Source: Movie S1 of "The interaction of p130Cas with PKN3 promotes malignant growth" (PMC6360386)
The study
The authors ask whether the Ser/Thr kinase PKN3 and the adaptor protein p130Cas interact, where each is found in cells, and what they do in the growth and invasion of mouse embryonic fibroblasts (MEFs) and cancer cells.

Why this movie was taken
It is part of the live-cell description of where PKN3 is found. A MEF was transfected with GFP-tagged wild-type mouse PKN3 and mCherry-LifeAct, which labels F-actin. For live imaging, cells were plated on fibronectin-coated glass and filmed about a day after transfection by confocal microscopy (63x oil) at 37 °C in medium with 10% serum. Three panels show the same field: left, GFP-PKN3 WT (grey); middle, mCherry-LifeAct ("mCherry-LA", grey); right, merge with PKN3 green and actin red. No drug or wound is mentioned. The frame interval, total duration and length of the yellow scale bar are not stated, and it is unclear whether this MEF has p130Cas.

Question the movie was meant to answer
Where in a living fibroblast is wild-type PKN3 found relative to actin structures, and how does this change as the cell moves its edges?

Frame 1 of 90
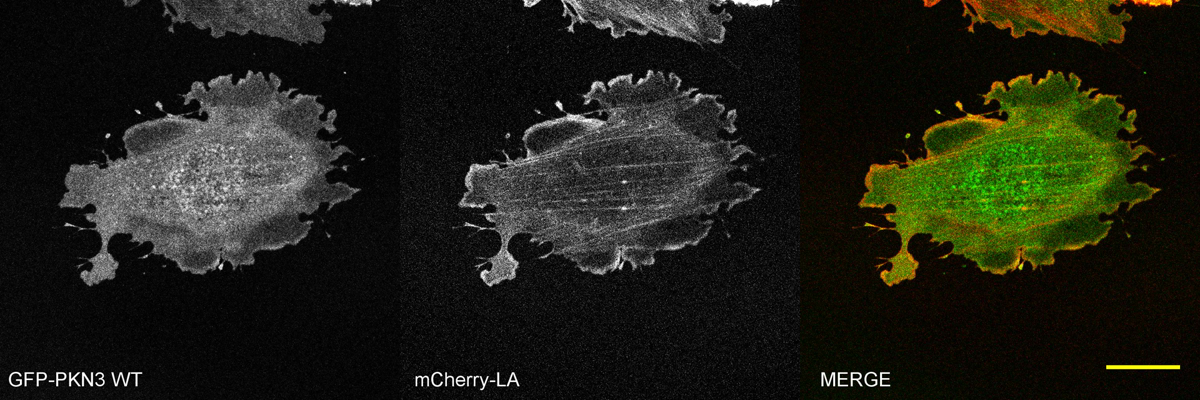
This fibroblast moves its edges by balancing two actin systems: branched networks that push thin lamellipodia outward, and contractile stress fibres that pull against adhesions to fibronectin. PKN3 is known from other work as a Rho-family effector kinase, so it could link GTPase signalling to either system, and p130Cas, an adaptor of integrin adhesions, is its suspected partner. The movie asks which actin structures PKN3 accompanies as edges extend and withdraw.

The cell is well spread and under tension, with LifeAct-labelled stress fibres running along its long axis. Actin is also concentrated in a rim around the scalloped margin, where thin lobes lie between concave stretches. Slender threads with swollen tips probably mark earlier retraction, and a paddle-shaped extension remains joined by a narrow neck.

PKN3 fills the cytoplasm, with bright puncta in the cell centre that actin does not match; these may be vesicles, but without a membrane or nuclear marker I can't say. PKN3 only weakly follows stress fibres. It dims inside the thin lobes, then rises again at their actin-rich rims. Thinness alone could explain the dim interiors, but the brighter rim suggests edge enrichment, unless the membrane is folded or ruffled there. One frame cannot show which edges are advancing.

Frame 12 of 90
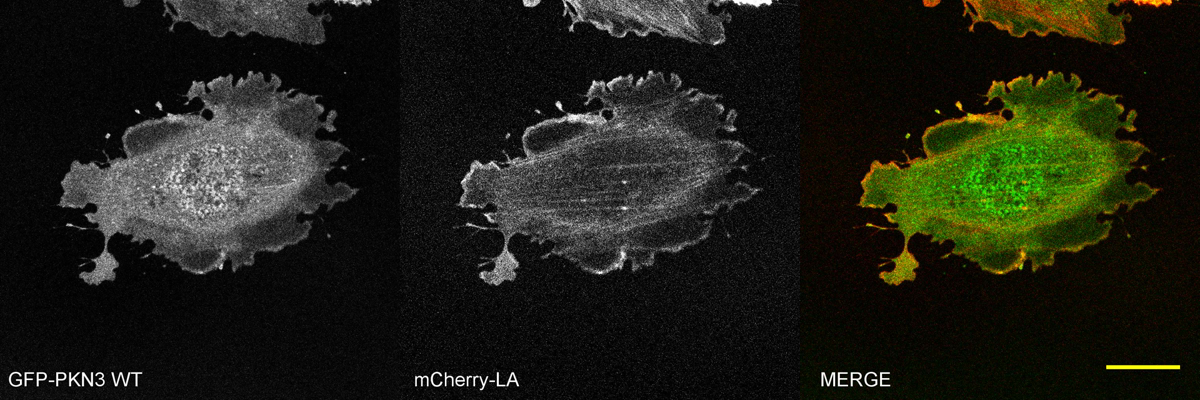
The cell remodels its margin locally without moving as a whole: its area and centre hardly change, so protrusion and withdrawal must be close to balanced. Beside the large thin lobe on the upper flank, the margin advances across the mouth of the neighbouring notch and reaches a slender thread that already spanned it, leaving a small, round cell-free gap by frame 10. Branched-actin growth probably drives the advance, with stiff, adhesion-anchored cable around the gap keeping it open. On the opposite flank two neighbouring lobes meet: the slit between them closes, and their facing edges become one seam rich in LifeAct and PKN3. The largest withdrawal is at the tethered paddle, whose neck narrows to about half its width, probably under tension.

PKN3 extends with actin into the growing upper margin and shares the seam, but neither signal ends up more intense than at the start. This places PKN3 at remodelling edges without showing recruitment, and overlapping lobes would raise both signals at the seam.

Several central stress fibres become fainter, through partial disassembly or a slight focus shift. The PKN3 puncta persist in the cell centre, again without matching actin.

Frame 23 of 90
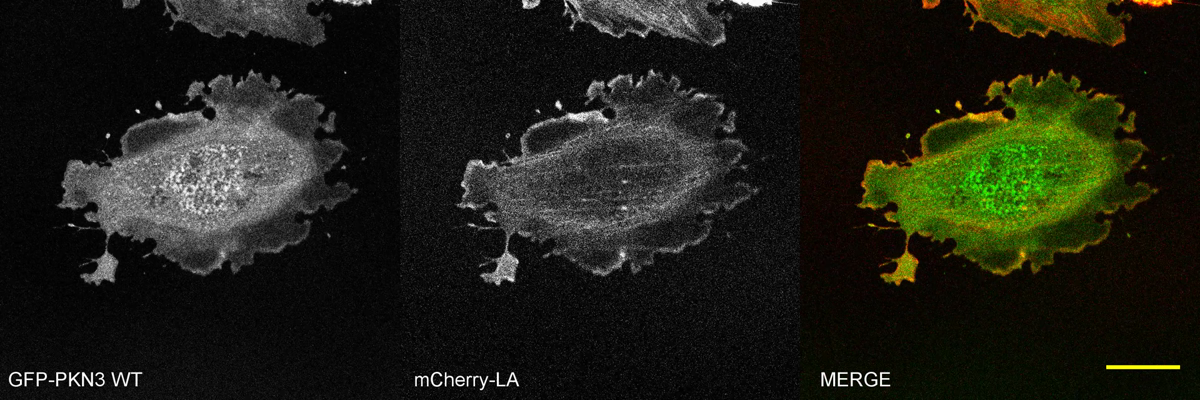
The cell keeps its balance of push and pull: its outline holds while remodelling stays in small stretches of margin. On the lower flank, the LifeAct-rich seam where two lobes met is still a bright arc at frame 20 and shrinks to a small spot by frame 23. The facing edges have probably stopped behaving as edges and are losing their branched actin as the lobes join. PKN3 remains bright in this spot, so it has not yet clearly left; overlapping membrane could account for both signals.

On the upper flank the thickened margin keeps both signals, but the round gap beside it widens by about two fifths in area. The margin around it is therefore yielding, by retraction or by tension pulling the hole open. The tethered paddle loses a little area and its neck thins further without breaking.

Central stress fibres look slightly fainter still, while the PKN3 puncta become a little coarser, some ring-like. A slightly higher focal plane could explain both, which weakens my earlier suggestion of stress-fibre disassembly. The rings would fit PKN3 around vesicles, though this remains a guess; actin still does not match them.

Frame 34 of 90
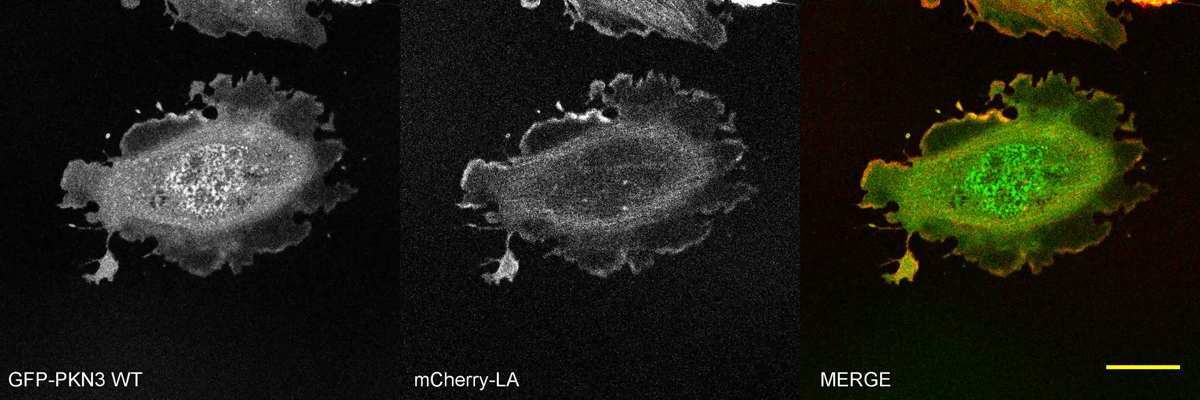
The fibroblast is still remodelling in place: its outline holds while actin is redistributed along short stretches of margin. On the upper flank, the broad actin band beside the gap condenses into a narrower, scalloped LifeAct rim, the thin, PKN3-poor lobe interior extends further behind it, and the gap itself widens again. The band was probably a ruffle or thickened lamella that spread thin, leaving actin concentrated at the edge, though contraction of the rim between adhesions could also scallop it. PKN3 stays in this rim and holds its brightness about as well as actin does.

On the lower flank, the remaining spot of the seam between the two joined lobes fades, and here PKN3 and LifeAct both fall by a third or more. Neighbouring rims dim less in actin, so most of this is a real local loss: PKN3 enrichment is reversible and leaves as the actin-rich edge disappears. Loss of overlapping membrane would dim both too.

The tethered paddle becomes narrower and keeps both signals. Central stress fibres are fainter again, while the PKN3 puncta and a few separate actin dots persist, so the puncta evidently don't depend on visible actin cables.

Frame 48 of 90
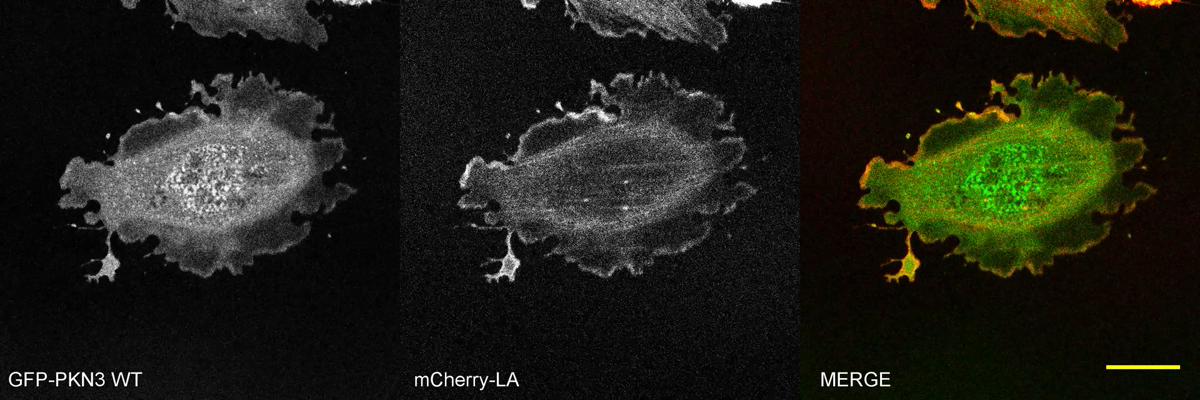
The fibroblast keeps its footprint while its edges change shape locally. At the narrow pole a small indentation deepens into a notch that divides the leading margin: the shoulder on the upper-flank side creeps forward with a strong LifeAct rim, while the edge beside the notch withdraws. Protrusion and retraction can therefore sit side by side in one pole, probably because adhesion or Rho-family signalling differs over a short distance.

On the upper flank, the LifeAct rim beside the gap thickens again into a curved band. The edge is probably folding back as a ruffle, or renewed branched-actin assembly is thickening it. PKN3 stays in this band but does not brighten with it, so a wider actin band does not by itself bring more PKN3. The tethered paddle keeps shrinking, and its sides become concave with sharp actin rims, as expected of a sheet held at a few points while it contracts.

Long central stress fibres become clearer again, so their earlier fading was more likely a focus shift than lasting disassembly. PKN3 follows them only faintly. Its central puncta keep nearly the same territory and dark pockets, suggesting a stable compartment in, over or around the nucleus, though no marker settles this.

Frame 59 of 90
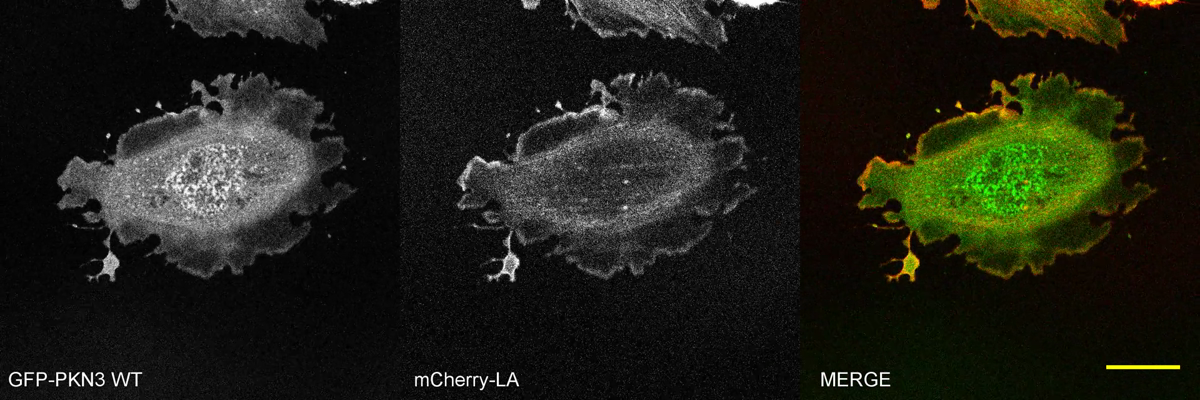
The fibroblast joins its upper margin more firmly while the tethered paddle goes on contracting. On the upper flank, a narrow arm from the neighbouring lobe tapers down to the LifeAct-rich rim and meets it beside the gap by about frame 55, thickening what had been a thin strand. A compact actin patch lies at the foot of this arm, probably where traction or an adhesion concentrates, and the gap becomes dome-shaped as the margin beneath it rises. PKN3 is present in the arm, the patch and the rim, at much the same level as before.

In the thin lower lobes, PKN3 and LifeAct dim slightly, in the rims as well as the interiors, and the contrast between rim and interior hardly changes. Central stress fibres fade a little at the same time, so a small focus shift is a better reading than flattening of the lobes. PKN3 still outlines the actin edge there, as it did before.

The paddle shrinks, its side branches get finer, and a small swelling becomes distinct on one side of its neck. Cytoplasm may be draining back through the neck, but transport isn't resolved. The central PKN3 puncta keep their territory.

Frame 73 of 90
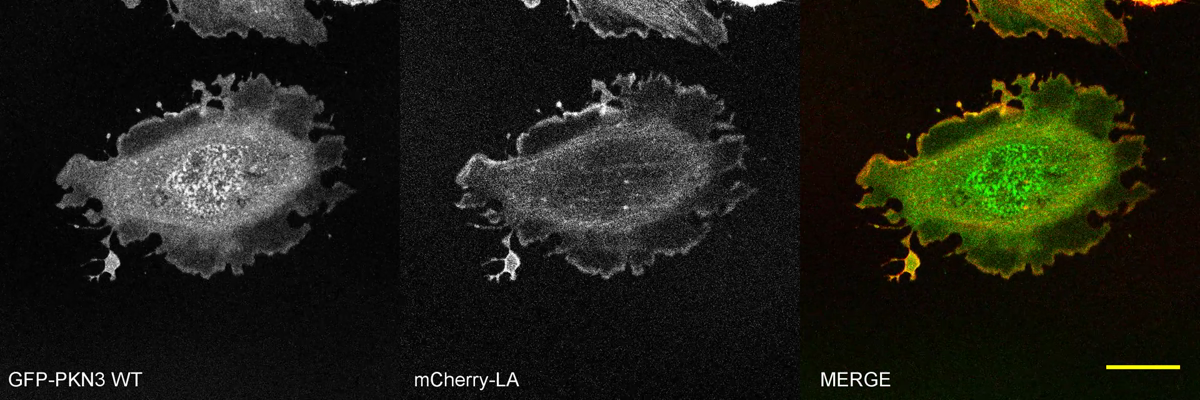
The fibroblast extends and smooths one shoulder of its narrow pole, where small indentations toward the upper flank fill in. Probably short stretches of branched-actin protrusion are joining up, although tension pulling the edge straight could also smooth it. The pole as a whole does not round off, because the notch in its tip stays open and deepens slightly. LifeAct still marks the advancing shoulder, if a little less strongly, and PKN3 forms only a modest rim over general cytoplasmic signal. PKN3 therefore accompanies this moving edge without standing out there as actin does.

On the upper flank, the gap flattens to a half-moon as the margin beneath it bulges in. The neighbouring actin rim brightens slightly and PKN3 rises slightly with it, keeping a short bright stretch above the dim lobe interior.

The swelling on the paddle's neck grows into a small triangular pouch but stays put, which gives no support to my suggestion of cytoplasm draining back; a small local protrusion is as likely. The paddle shrinks a little more. Central stress fibres change little, with PKN3 still only faintly along them, and the PKN3 puncta rearrange locally within the same territory.

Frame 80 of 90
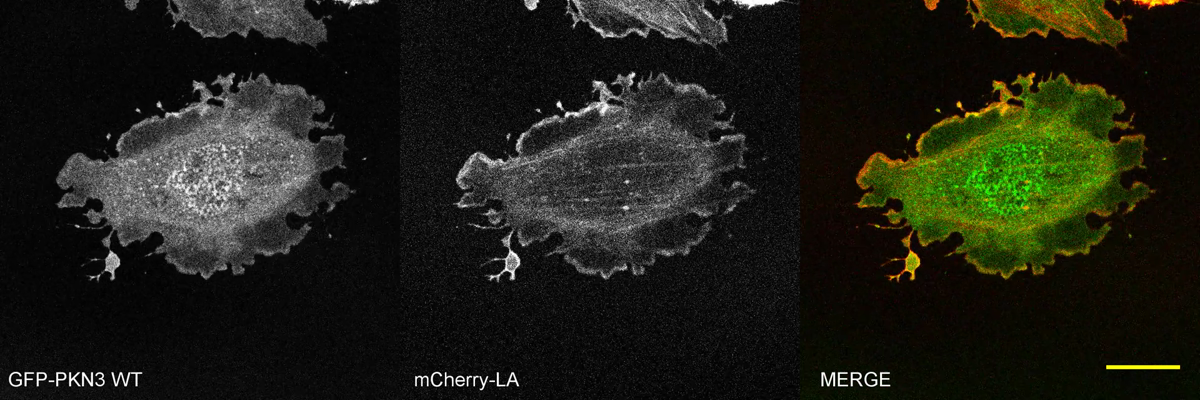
The fibroblast holds its overall shape over this interval, with pushing and pulling at the margin still balanced, but its upper gap keeps closing: the margin beneath it rises further and the gap loses about a fifth of its area. The rim beside it becomes somewhat brighter in LifeAct and PKN3 together. At the narrow pole, by contrast, the actin rim strengthens while PKN3 stays at the same modest level. A focus change may add to the actin gain at both places, but it would not by itself explain why PKN3 follows actin at one edge and not at the other.

In the cell body, long stress fibres become distinct while the central PKN3 puncta become slightly finer and dimmer. Fibres also sharpen in the neighbouring cell, so the optical plane has probably moved closer to the basal surface, and this isn't good evidence for new fibre assembly or PKN3 loss. The opposite changes suggest the puncta lie mostly above the basal fibres, in or over the nuclear region. With the fibres clear, PKN3 shows faint streaks along them, far weaker than the actin itself, so the actin-rich edge remains its more obvious partner in this cell.

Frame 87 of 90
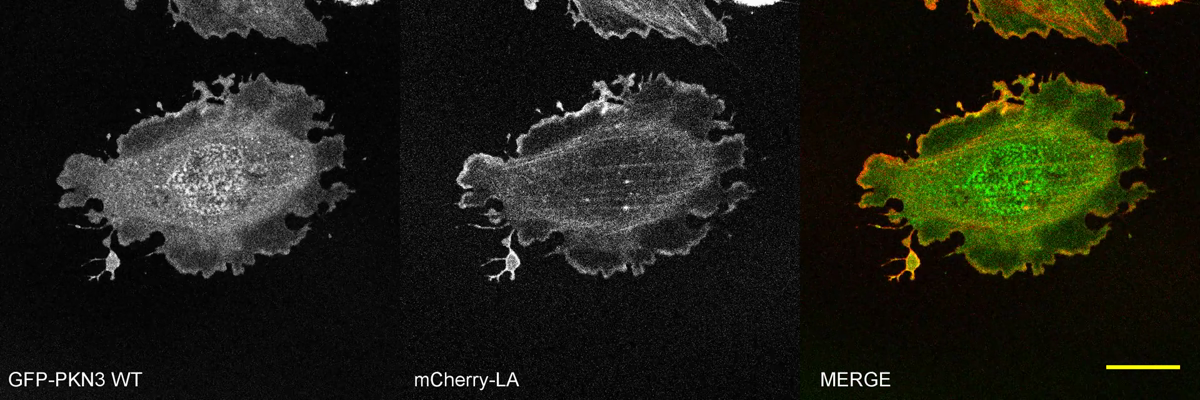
The fibroblast ends with almost the footprint it began with, balancing protrusion and tension while it turns over actin at the margin. At the narrow pole, the LifeAct rim becomes broader and slightly brighter, especially over the forward shoulder, but PKN3 there does not rise and remains only modestly above the nearby thin cytoplasm. The rim probably holds dense branched actin, and PKN3 again fails to rise in proportion. Beside the upper gap, which has narrowed to a slit, actin and PKN3 stay raised together, although folded membrane could still contribute.

Stress fibres along the upper flank and through the cell body stand out a little more clearly, while the PKN3 puncta become finer, consistent with another small focus shift toward the basal surface. PKN3 runs faintly along one long central fibre and several others, as it has since the start: it rises by roughly a tenth where LifeAct rises by about two fifths. This is a weak but repeatable match, which could mean light binding to fibres or slightly thicker cytoplasm along them. The clearer pattern is PKN3 at actin-rich edges and in a central punctate pool whose identity remains unresolved.

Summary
This fibroblast holds its footprint, within about 1% in area, by balancing actin-driven protrusion at its margin against tension along its stress fibres. Times are frame numbers, because the interval is unknown; each image is held for about three or four frames, so timing is no finer than that. At frame 1, LifeAct marks long stress fibres and a scalloped rim, while PKN3 fills the cytoplasm, forms central puncta and rises at many rims. By frames 10-12, the upper margin grows to a thread across a notch, enclosing a round gap, and two lower lobes meet along an actin- and PKN3-rich seam. The seam's actin shrinks to a spot by frame 23, and both signals fade there by about frame 34. The gap widens until about frame 34, then closes to a slit by frame 87, with an arm from the next lobe meeting its rim near frame 55. A notch opens in the narrow pole from about frame 30 to 48 while the shoulder beside it advances. Meanwhile, a tethered paddle shrinks to about half its area, leaving thin branches. Stress fibres fade and return as the puncta change in the opposite direction, so focus drift explains much of that change.

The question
The movie answers partly. PKN3 is broadly cytoplasmic, enriched at actin-rich edges and in a central punctate pool that actin does not match. At the most actin-rich edges it is about 1.4-1.7 times as bright as the cytoplasm just behind, throughout the movie. It changes with the margin: PKN3 and actin are lost together from the lower seam between frames 23 and 34, and vary together beside the upper gap. PKN3 also follows stress fibres faintly but repeatedly. Thickness and folded membrane could raise any cytoplasmic protein at edges. In the companion movie of the GFP-PKN3 mPR mutant, however, PKN3 at actin-rich edges is no brighter than the cytoplasm behind, which favours true enrichment of the wild type. Those edges are less actin-rich and each movie shows one cell, so this is support, not proof. The dimming of the lower lobes does not help, because rims and interiors dim together. Net edge movement is small, so the movie cannot establish PKN3's order relative to actin or any role for it.

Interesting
First, PKN3 keeps a central pool of puncta, some ring-like, in one territory throughout. It could be vesicular, or lie in or over the nucleus; overexpression could also create it. I am confident it persists, but not of its identity. Nuclear and endosomal markers, z-stacks and endogenously tagged PKN3 would test this.

Second, PKN3 and actin rise and fall together beside the gap, but at the narrow pole actin strengthens late (frames 73 to 87) while PKN3 does not. Edges may differ in Rho activity or membrane folding. My confidence is moderate; a membrane marker for ratio imaging, with a Rho biosensor, would separate these.

Third, the paddle withers steadily from a broad sheet to a compact body with thin branches, keeping both signals, as its neck thins. The shrinkage is clear. It may be a retracting protrusion whose remaining adhesions hold the branches, but the cause is a guess. Imaging paxillin and inhibiting myosin II would test adhesion and contractility.

